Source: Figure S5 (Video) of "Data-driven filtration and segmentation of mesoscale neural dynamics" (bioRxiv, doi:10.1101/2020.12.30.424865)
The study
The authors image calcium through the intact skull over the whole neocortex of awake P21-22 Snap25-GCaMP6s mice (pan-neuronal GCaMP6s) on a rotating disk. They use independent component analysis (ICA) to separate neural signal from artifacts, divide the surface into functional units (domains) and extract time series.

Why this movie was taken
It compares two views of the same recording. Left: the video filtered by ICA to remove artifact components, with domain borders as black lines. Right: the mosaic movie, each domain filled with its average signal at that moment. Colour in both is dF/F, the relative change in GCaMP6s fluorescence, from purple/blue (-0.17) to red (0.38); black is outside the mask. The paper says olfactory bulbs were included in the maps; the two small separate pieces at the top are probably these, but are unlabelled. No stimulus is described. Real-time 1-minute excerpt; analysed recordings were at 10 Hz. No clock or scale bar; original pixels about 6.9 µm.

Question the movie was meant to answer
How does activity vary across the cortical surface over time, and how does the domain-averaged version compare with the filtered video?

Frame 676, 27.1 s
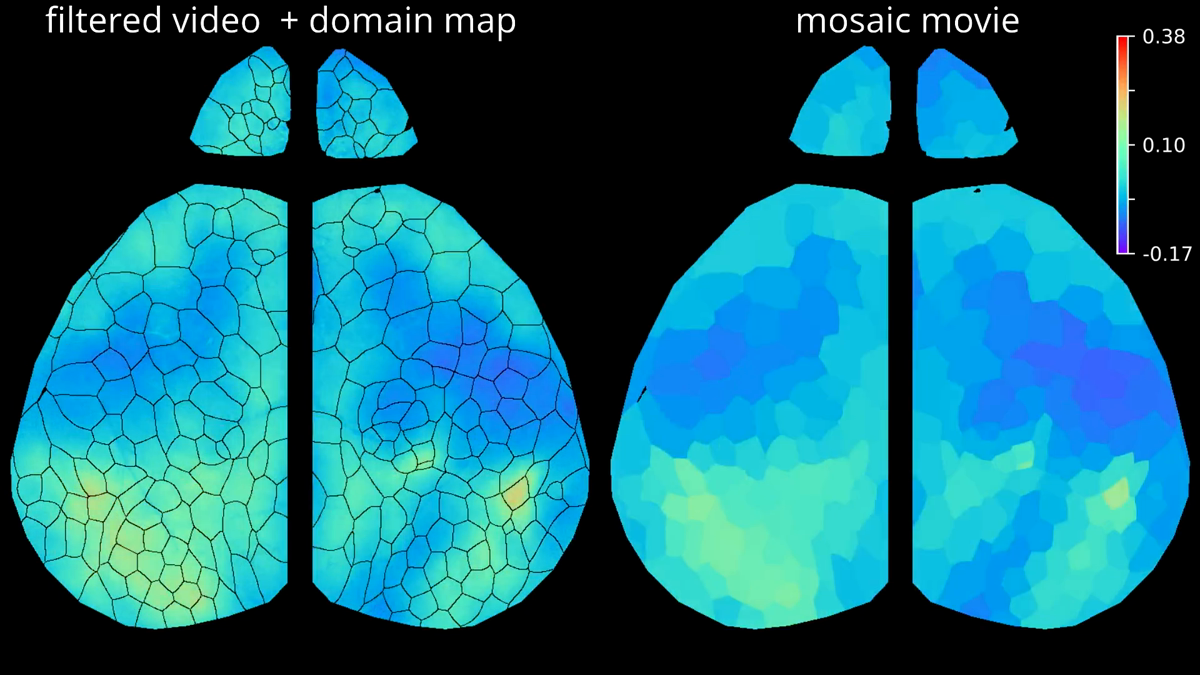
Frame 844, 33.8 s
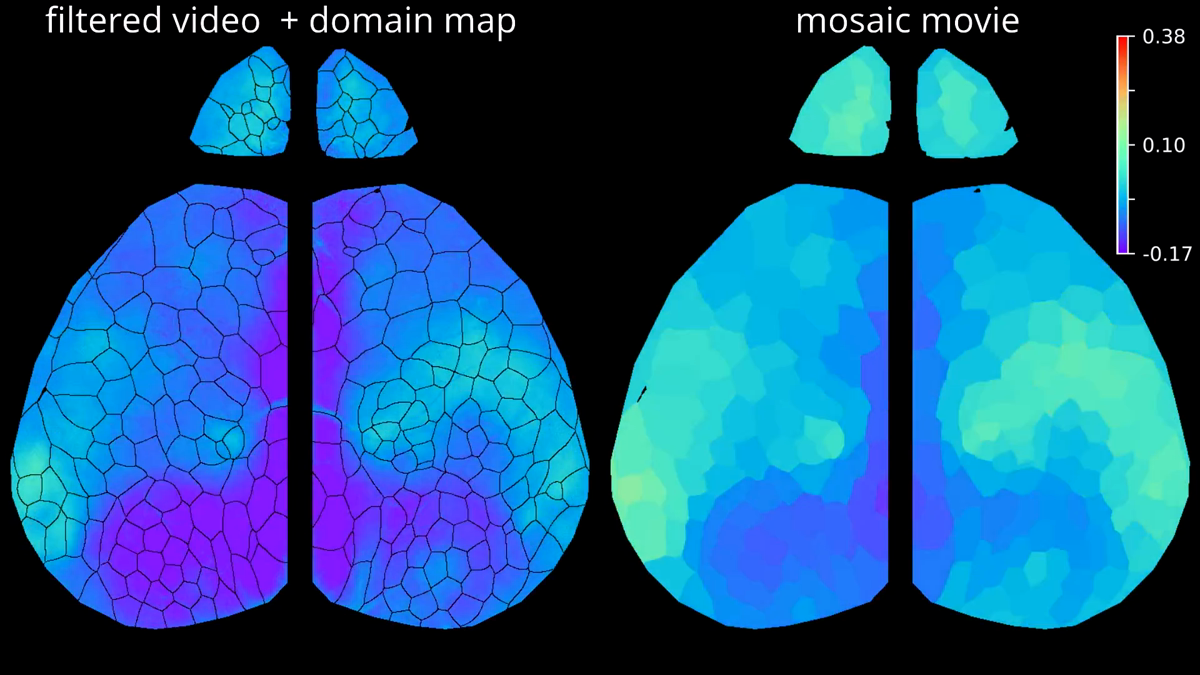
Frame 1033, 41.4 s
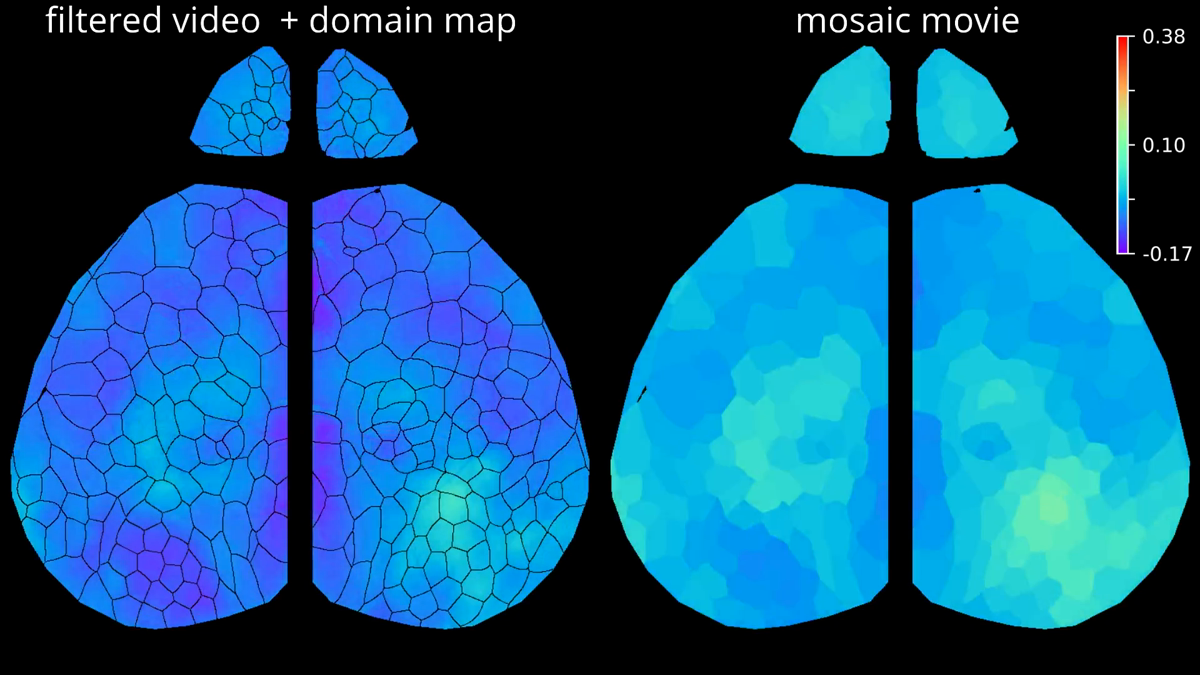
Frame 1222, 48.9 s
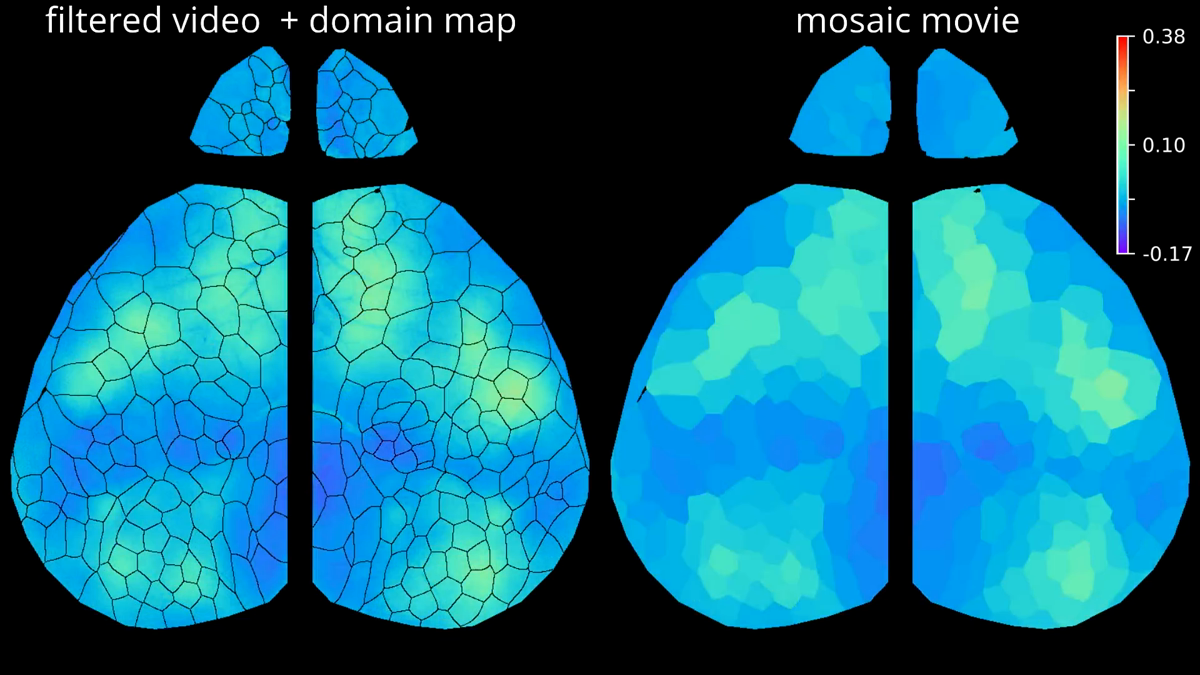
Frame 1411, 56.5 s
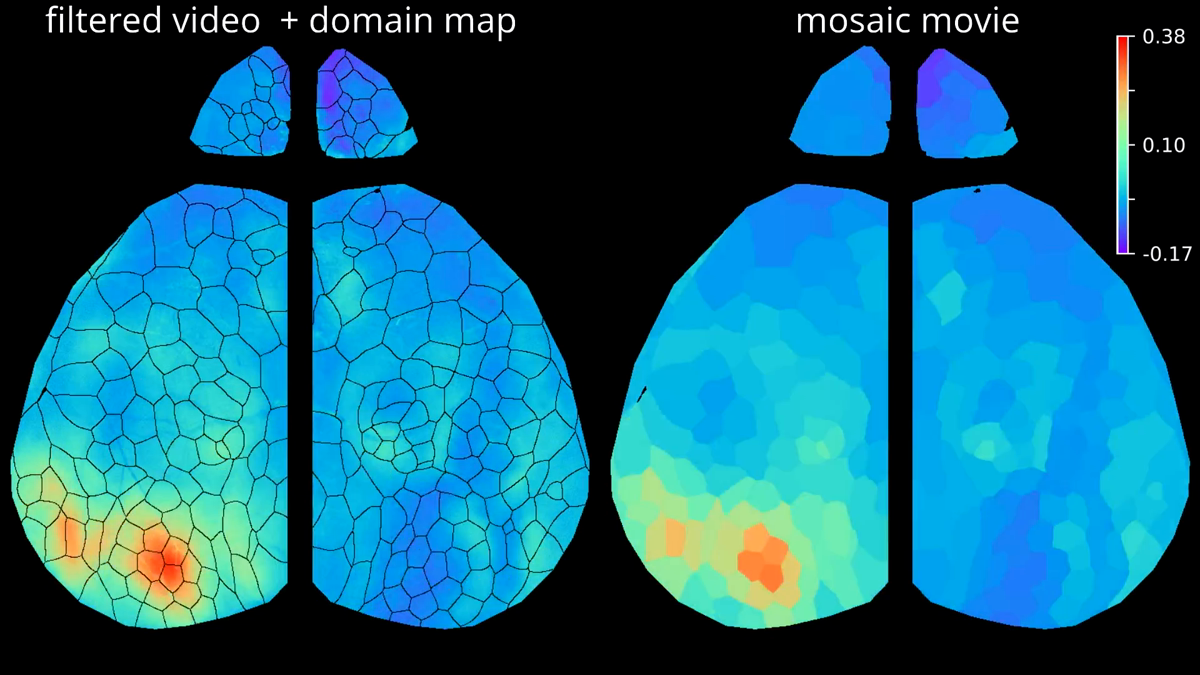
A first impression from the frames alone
Visual bursts are often followed 1-2 s later by a deep trough, frequently deeper on the side that fired more strongly. Seen: left posterior cortex leads at 22.3-22.5 s and is the deeply low side at 24.0 s. It leads at 42.6-42.8 s and is the deeper side at 44.6 s. It fires at 56.5-56.7 s and is the deep side at 58.3 s. Bilateral bursts at 8.1, 34.3 and 48.0 s are followed by low visual cortex at 9.4, 36.0 and 49.7 s. The notes treat bursts and troughs as separate network states; this lag and side match suggest that a burst may cause the later trough. Inference: candidates are local adaptation or recruited inhibition, thalamic hyperpolarisation, a delayed blood-volume rise that absorbs light, or filter undershoot. It is not universal: after the left burst at 28.2 s the right side is lower at 29.1-29.3 s, and at 49.7 s the right is deeper although the preceding burst was not clearly right-dominant.

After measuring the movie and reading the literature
Visual cortex lows precede bursts as often
In one minute of spontaneous mouse brain activity, visual-cortex lows were on average as deep before 24 bursts as after them, and the deeper low lay on the harder-firing side in only 12 of 24, so the recording does not show that a burst causes the low that follows.

Cause could not be tested: the movies hold no reflectance, GFP or electrical channel, and the excerpt is one minute. What can be tested is whether lows follow bursts more than they precede them, and whether they favour the stronger side.

I converted the colours back to dF/F and followed left and right posterior cortex. The named frames are correct: the left side leads at 22.4, 42.7 and 56.6 s and is lower at 24.0, 44.6 and 58.3 s. Yet the 22.5 s event was already left-low before its burst.

Over 24 mosaic bursts the lows are as deep before (-0.097) as after (-0.093), and the deeper low lies on the stronger side in 12 of 24 after and 12 of 24 before. Side correlation is -0.23, within its circular-shift null (p=0.24). By the reader's own test, equal troughs before bursts, the causal reading is not supported.

Some results lean the other way. Among lopsided bursts the match is 11/17 after and 8/17 before in the mosaic, 15/20 and 12/20 in the filtered panel. A shift test averaged over 12 settings gives p=0.26 in the mosaic and 0.064 in the filtered panel; after-minus-before reaches p=0.036 in the filtered panel, uncorrected. The left side simply varies more than the right; when the two are scaled alike, the match falls to p=0.55 and 0.10. Left mosaic troughs follow a left burst in 75% against 48+-10% by chance, but the right and the filtered panel do not. Added synthetic undershoots show that effects of 20-50% of burst height could be missed.

The simplest biology is brief visual bursts above a long quiet floor. Because dF/F is measured against mean fluorescence, quiet cortex plots negative: the left trace's commonest value is -0.054. Lows coincide with relatively high anterior cortex (r=-0.75 mosaic, -0.31 filtered). ICA on a de-meaned video probably exaggerates this; that is inference. A global filter cannot create side differences. Blood absorption is plausible, since it lowers V1 fluorescence elsewhere, but is untested here.

The second movie, with unfiltered video, shows no side match (5/10 after, 6/10 before), though with few events. The paper's text passages and all its figures neither report nor plot the relation. Nearest is PMC6510533, where interhemispheric correlation falls quickly and sometimes turns negative. Nothing new is established beyond a weak, untested side bias in one recording.

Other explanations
1. Local adaptation, recruited inhibition or thalamic hyperpolarisation (about 12%). For: three left events, lopsided bursts in the filtered panel, left mosaic 75% vs null 48%. Against: no before/after depth difference over 24 bursts, right hemisphere near null, no repeat in S4, weaker after SD scaling. Mechanism untestable without electrical recording.
2. Delayed blood-volume absorption (about 10%). For: single-wavelength imaging; low-frequency haemodynamic effect in the authors' GFP mice; V1 haemodynamic decreases after visual stimuli are known (PMC12119086). Against: same data as for 1. Untestable here.
3. Filter undershoot from the 0.5 Hz high-pass on the re-added mean (about 4% as main cause). Against: it acts on one global trace, so it cannot create L-R differences; mosaic and mean-subtracted signals show the same lows. It adds common fluctuations to the filtered panel. S4 original and neural left ROI, minus global mean, correlate at 0.9996.
4. Weak rhythm of about 2.5-3 s (about 9%). Left ROI autocorrelation -0.30 at 1.9 s, +0.12 at 2.9 s. It gives lows before and after bursts, so it overlaps with the best explanation; one minute is too short to establish it.

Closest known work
Nearest: PMC6510533 (opened, passages read): widefield voltage and calcium, including Snap25-GCaMP6s mice. Same: ongoing activity largely bilateral, less so in monocular V1; correlation between corresponding regions of the two hemispheres falls to 0 in about 100 ms and in some mice turns negative. Differs: task setting, no burst-to-trough or side-match claim.
PMC11002944 (opened, passages read): Thy1-GCaMP6s visual cortex dips below baseline about 5 s after a 10 s electrical stimulus ends, after haemodynamic correction. Same: local after-depression. Differs: evoked and slower.
PMC12119086 (opened, passages read): GFP signal in V1 falls during visual stimuli through haemodynamic occlusion.
Searches returned no paper on side-matched lows after spontaneous visual bursts; the index is limited. What is left as new: nothing established, only an untested weak side bias.

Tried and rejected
12 threshold/window settings in three signals: the most favourable, lopsided bursts in the filtered panel at 1.3-2.0 s, gave 13/16 to 13/19 depending on setting and threshold. Tested across all 12 settings with circular shifts: p(max) 0.064 filtered, 0.50 mosaic, and 0.30 filtered after SD scaling. Time-reversal asymmetry against IAAFT surrogates p=0.08-0.96. Isolated bursts: only 7, and the isolation rule itself biases before/after comparison, so not used either way. Synthetic undershoots show that all-event side counts and before/after minima are insensitive to small effects, so the null is not proof of absence. S4 mean level in the original is higher after bursts than before (0.018 vs -0.019, p=0.04), opposite to an undershoot, but slow whole-cortex swings dominate it.

